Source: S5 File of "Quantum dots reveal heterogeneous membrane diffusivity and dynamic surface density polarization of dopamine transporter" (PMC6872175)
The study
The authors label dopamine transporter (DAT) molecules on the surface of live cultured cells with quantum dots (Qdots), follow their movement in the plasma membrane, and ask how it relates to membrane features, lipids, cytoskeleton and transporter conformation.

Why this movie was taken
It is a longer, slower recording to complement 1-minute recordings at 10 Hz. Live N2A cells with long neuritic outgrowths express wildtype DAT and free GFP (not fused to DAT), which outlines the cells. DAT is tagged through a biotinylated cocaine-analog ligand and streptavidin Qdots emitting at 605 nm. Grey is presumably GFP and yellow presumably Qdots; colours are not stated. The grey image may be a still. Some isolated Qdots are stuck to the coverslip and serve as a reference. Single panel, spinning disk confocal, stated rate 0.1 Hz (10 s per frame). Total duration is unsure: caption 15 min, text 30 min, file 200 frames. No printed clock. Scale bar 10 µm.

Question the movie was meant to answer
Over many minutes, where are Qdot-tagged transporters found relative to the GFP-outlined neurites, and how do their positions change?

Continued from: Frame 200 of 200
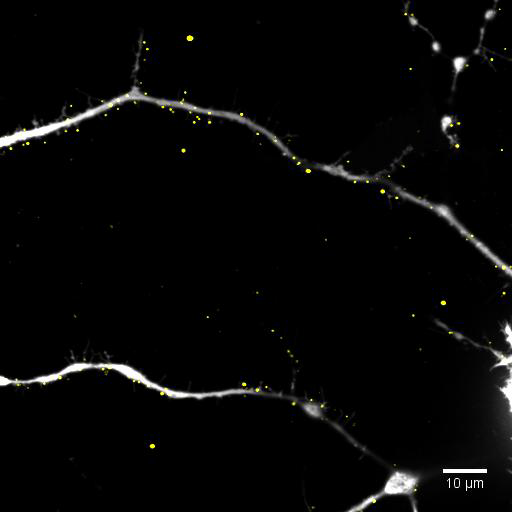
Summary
DAT is a plasma-membrane transporter that takes dopamine back up, and each Qdot here reports surface transporter bound to the cocaine analog. From frame 1, tagged DAT is punctate along neurites and fine side processes. By frame 42 and again by frame 93, Qdots have regrouped on filopodia, the side branch and a nearly GFP-free process between the neurites. There they draw into a pair at frame 148, crowd in one stretch for about 40 frames, then string out toward the lower neurite's protrusion by frame 200. Bunching and spreading reverse repeatedly, which fits mainly lateral diffusion along narrow membrane; swinging processes and blinking could contribute. A companion 10 Hz movie of this same field (S4) shows Qdots moving continuously back and forth along the same curved path, which supports diffusion there.

The coverslip references move at most about 0.1 µm within any one interval, but share a slow drift of about 1.2 µm over the movie while the GFP outline does not move. The outline is therefore probably a still, and micrometre offsets from it late in the movie are unreliable. The faster local rearrangements exceed this drift. The number of visible Qdots falls by about a third while the brightest references barely change, so blinking off, loss, uptake or defocus removes some transporters from view.

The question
The movie answers it partly. About two thirds of the detected Qdots (64%) lie within 1 µm of the GFP outline, which covers only a tenth of the field; much of the rest is on lines that continue visible protrusions or stuck to bare coverslip. Their positions change over micrometres, reversibly and with no sustained direction. The contraction and release between the neurites (frames 143–148 and 195–200) show this best. The shaft toward the cell body gains only passing visitors, one lasting 17 frames (179–195). A few Qdots hold place: one by the upper neurite follows the references to within about 0.04 µm and is probably stuck, whereas the bright one before the thickening wanders over about 1 µm and is confined instead. The movie cannot establish individual paths, diffusion rates or exchange at junctions, because of the gaps between frames, blinking and probably static outline. Absolute speeds are also uncertain: the caption's 15 min for 200 frames, like the 30 min for 400 frames of its sister movie, works out at 4.5 s per frame rather than 10 s.

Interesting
1. Tagged DAT repeatedly occupies one curved path, nearly without GFP, and a second short arm, both converging on the lower neurite's protrusion. They are probably very thin processes, so a cytoplasmic marker may underestimate DAT-bearing membrane. I am fairly confident; in other cells wildtype DAT is enriched in filopodia, cell edges and cell-connecting nanotubes (PMC5511133). Cocaine analogs favour the outward-facing form that this enrichment requires (PMC5511133), so the tag itself might add bias. A membrane dye with simultaneous live imaging, and a conformation-neutral DAT label, would test both.

2. Qdots gather several times in nearly the same stretch of that process, then disperse. This could be a weak trap, a widening or chance. Confidence is low. Faster, drift-corrected tracking compared with simulated diffusion on the measured shape would test it, as would mild actin or cholesterol disruption.

3. Immobile and confined transporters coexist with mobile ones. A Qdot beyond the lower neurite's swelling roams over 2–3 µm, then from frame 68 stays within about 0.1 µm (standard deviation) of one place to the end. A bright Qdot or small group beside the lower neurite, before its swelling, is visible in every frame and wanders within less than 2 µm. In other work much filopodial DAT is immobile (PMC5511133); binding to the cortex or substrate could each explain the stop. Confidence is moderate that mobility changed, low for the cause. An unbound-Qdot control and a second DAT label would distinguish confinement from nonspecific attachment.

